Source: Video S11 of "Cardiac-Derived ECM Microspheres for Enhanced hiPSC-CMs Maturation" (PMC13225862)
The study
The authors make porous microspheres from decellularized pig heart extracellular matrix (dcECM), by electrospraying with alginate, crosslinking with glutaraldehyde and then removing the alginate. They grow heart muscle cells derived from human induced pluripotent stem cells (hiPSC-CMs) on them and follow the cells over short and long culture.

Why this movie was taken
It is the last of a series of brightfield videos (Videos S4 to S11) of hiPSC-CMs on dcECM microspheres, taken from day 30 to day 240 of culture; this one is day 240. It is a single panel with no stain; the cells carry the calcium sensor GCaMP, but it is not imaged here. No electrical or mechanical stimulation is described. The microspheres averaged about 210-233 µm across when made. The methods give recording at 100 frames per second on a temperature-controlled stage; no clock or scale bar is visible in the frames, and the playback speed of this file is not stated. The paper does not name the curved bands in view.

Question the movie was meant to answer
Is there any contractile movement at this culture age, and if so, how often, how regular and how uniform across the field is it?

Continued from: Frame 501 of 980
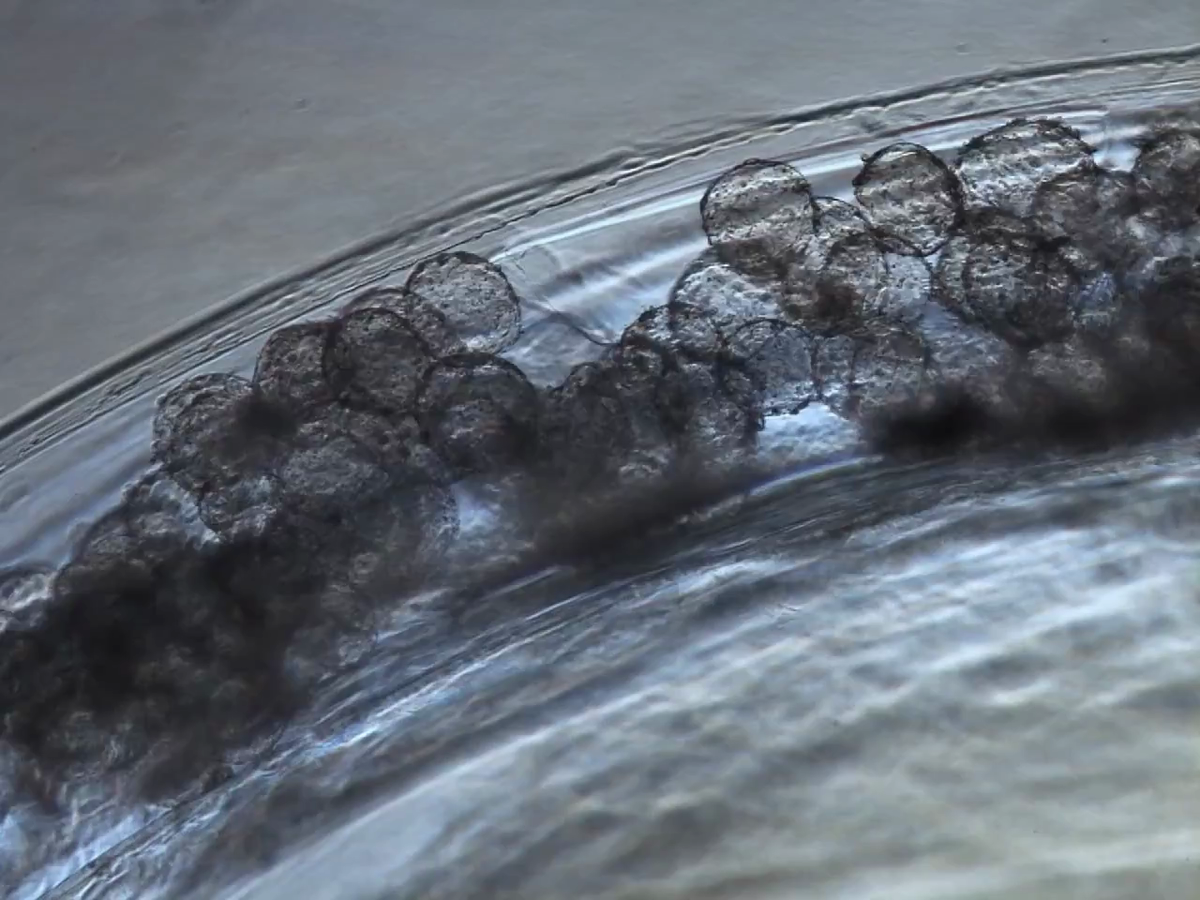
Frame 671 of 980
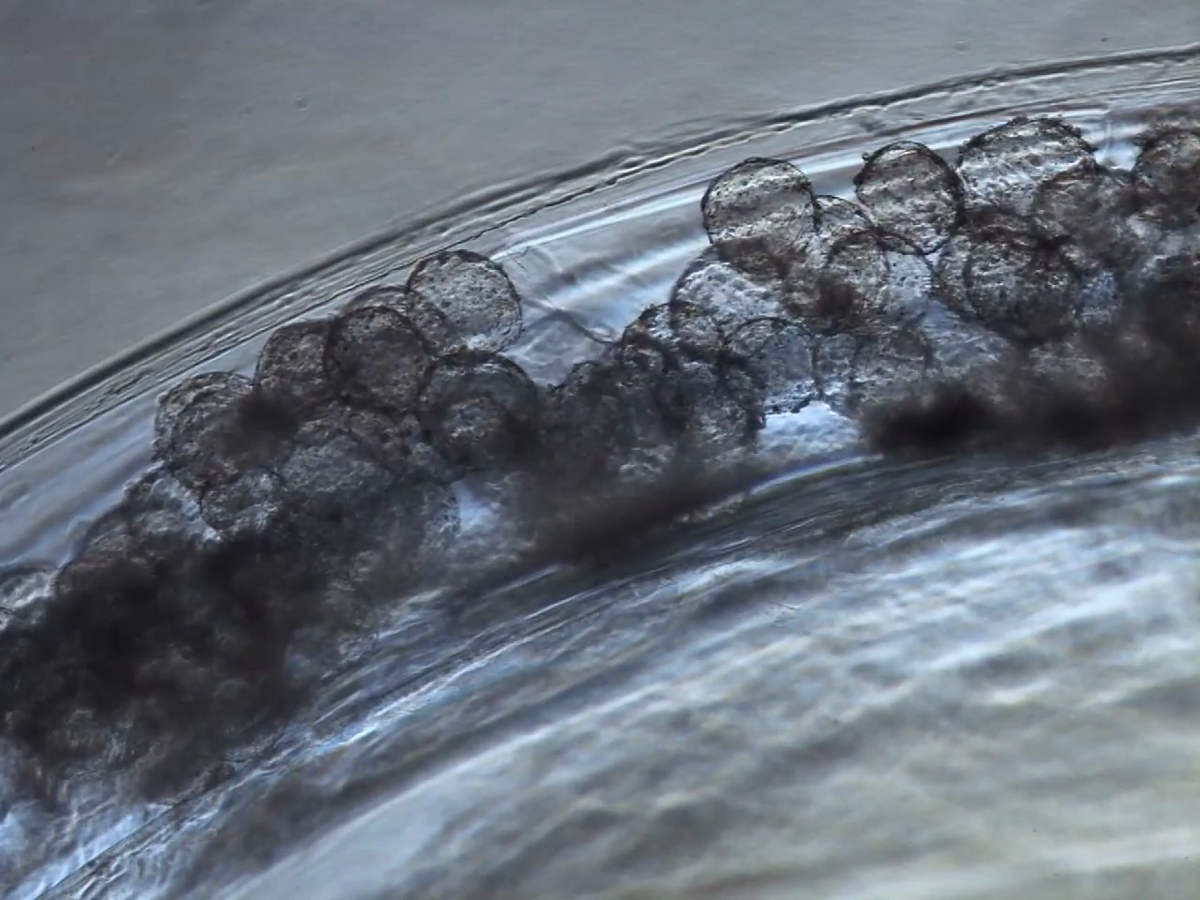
The cardiomyocytes keep beating, another dozen times in this interval and about 14 frames apart, and the tissue's resting state is essentially unchanged. The beads return to nearly the same places and contacts, with no visible compaction or detachment, consistent with a steady intrinsic pace.

The latest beat is brief within its cycle. The beads are at rest, displaced two frames later, part-way back after two more, and then quiet for the remainder. Cells probably fire one short, synchronized shortening, then relax fully before the next trigger.

Neighbouring beads on the right take different paths: the leftmost outer bead shifts sideways along the curve and slightly inward by about 4% of its diameter, those farther right hardly move, and the darker beads beneath are carried outward by about 6%. The left-hand beads near the gap slide along the curve as far as the leftmost right-hand bead and in the same direction. Cells probably pull between beads in several directions, rather than the cluster moving as one rigid block. Both clusters moving in the same frames fits a shared trigger, although mechanical linkage through the packed beads would look similar.

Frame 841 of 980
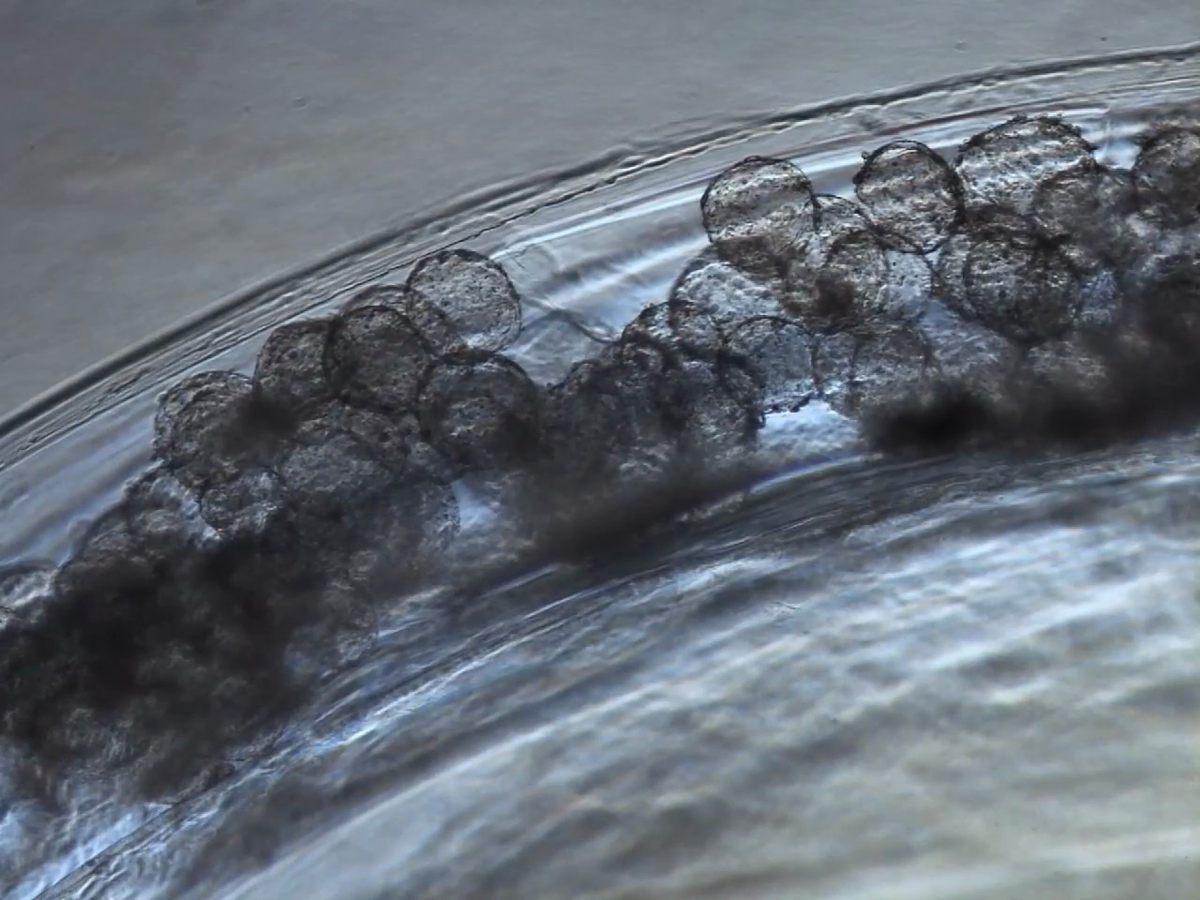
The cardiomyocytes are still contracting near the end of the recording, but the rhythm has become less even. Of the ten beats in this interval most come 14 to 16 frames apart, yet two pauses stand out: one of about 24 frames around frames 721-745, and one of about 22 just before the latest beat, frames 807-829. During both, the left-hand cluster, the right-hand beads and the dense tissue all lie still together, so no part of the visible tissue beats on its own. That fits a common trigger arriving late. Neither pause is twice the usual interval, so a simple skipped beat, with the pacemaker firing on time but failing to spread, explains them less well than a delayed or reset pacemaker. The electrical signal is not recorded, so this is a guess.

The beat that ends the second pause looks ordinary. Within about two frames the deeper right-hand beads are carried outward by about 4% of their diameter and the left-hand beads near the gap slide along the curve by about 3%; all are nearly back within four frames, with cells probably relaxing fully as calcium is taken up and the matrix recoils.

The beads rest in almost the same places and contacts as before, with no progressive compaction or detachment. Without the playback speed, none of this gives a beating rate.

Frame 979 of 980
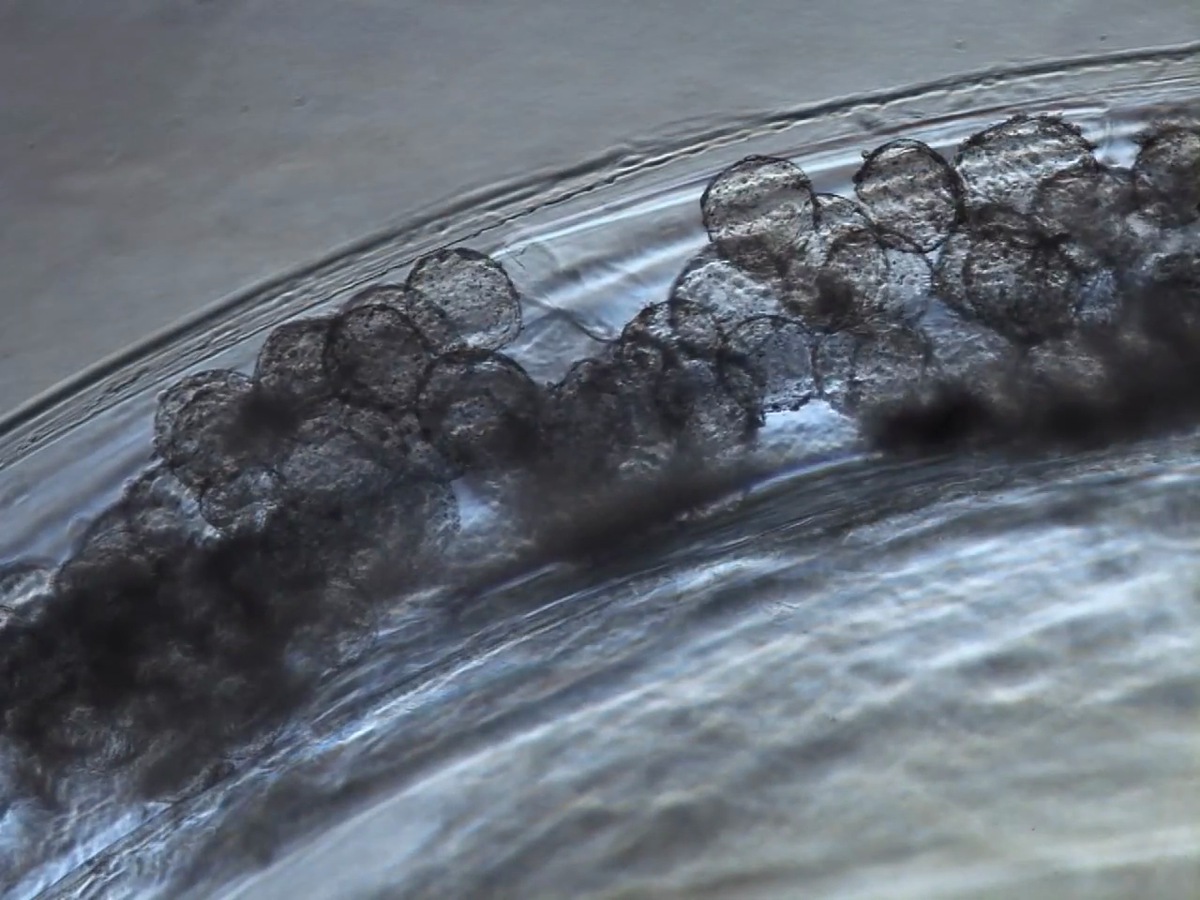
The cardiomyocytes end the recording still contracting. Nine more beats fill this interval, 14 to 18 frames apart with no further long pause, so the pace is somewhat slower than at the start, when it was nearer 14. In the last beat the right-hand beads sit at rest, are displaced within two frames, and are back in place about four frames later, staying quiet through the last view. The paths again diverge, with the leftmost outer bead slipping sideways and slightly inward by about 4% of its diameter while the darker beads beneath it move outward by about 6%. The left-hand beads near the gap slide as far as that outer bead and in the same direction. That fits many cells shortening together but pulling between beads along different lines, before calcium reuptake and matrix recoil restore rest.

At day 240, then, the movie shows repeated contraction without described stimulation, probably self-paced, and no visible loosening or compaction of the aggregate. The rhythm is regular apart from the two earlier pauses and a slight slowing. Motion is uneven, strongest in the deeper right-hand beads and fading in the left-hand cluster away from the gap, which could reflect weaker force or firmer anchorage. Force, calcium, the fraction of living cells and the true beating rate remain unknown.

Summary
These hiPSC-cardiomyocytes, on and between decellularized-matrix beads, still contract at day 240. With no stimulation described, the rhythm is probably intrinsic: calcium-triggered shortening tugs the stiff beads, then calcium reuptake and matrix recoil restore rest, although neither calcium nor force was imaged. The tissue is quiet through frame 5, moves by frame 7, peaks near frame 9 in the deeper right-hand beads and is almost at rest by frame 11. Sixty-six beats follow one another to the end of the file, each lasting about five or six frames: a rise of one or two frames and a return of about four.

The pace slows slightly, from about 13.7 frames per beat in the first 180 frames to about 15.6 in the last 140, with two longer pauses between. Both clusters move in every beat, with no consistent delay that this sampling can resolve. Beads near the gap slide along the curve by 3-4% of their diameter, deeper right-hand beads move outward by about 6-8%, and the dense inner tissue moves by about 1-4%. No compaction or detachment is visible. The slow outward shift between frames 1 and 979 is largely shared by the flanking bands, so it is mostly view drift, not remodelling.

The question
The movie answers this partly. Contractile movement is clearly present: 66 beats, while the flanking bands do not twitch. Frequency is known only as about one beat per 14-16 frames. At 100 frames per second that would be about seven per second, which is implausible, so no rate can be given. If each beat lasted the 230-400 milliseconds measured in other hiPSC-cardiomyocyte clusters (PMC10643565), the rate would be roughly one per second, but that is an inference. Rhythm is regular to within about a frame for most of the movie, broken by pauses of about 24 frames (721-745) and 22 frames (807-829). Timing is shared across the field; amplitude and direction are not. Motion is strongest in the deeper right-hand beads, similar in the outer beads on either side of the gap, and weaker in the left-hand cluster away from the gap.

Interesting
1. Two pauses after frame 700 silence the whole visible tissue together, and neither is twice the usual interval. That fits a delayed or reset pacemaker better than a simple skipped beat. Beat size does not become more variable. Lost frames would shorten an interval rather than lengthen it; repeated or unevenly timed frames could mimic a pause, though frames within them are not exact copies. I am confident of the gaps in frame count, unsure of the cause. Timestamped GCaMP imaging with field-potential recording would test it.

2. All regions twitch together, yet neighbours move along different paths: the left-hand cluster and nearest right-hand bead slide along the curve, while deeper right-hand beads go outward, peaking about a frame later. Cells may be electrically coupled but pull in different directions, or passive drag may carry some beads. I am sure of the motion, unsure of coupling. Calcium mapping, gap-junction block and staining for connexin 43 and sarcomere orientation would separate these.

3. A thin curved edge, perhaps of a translucent sheet, spans the gap between the clusters from the first frame to the last, and shifts by about 1% of a bead diameter in many beats, less than the beads at either end. It could be a cell or matrix bridge transmitting force or impulses, or a passive film. Confidence in its role is low. Confocal staining, then cutting it while recording both clusters, would test this.

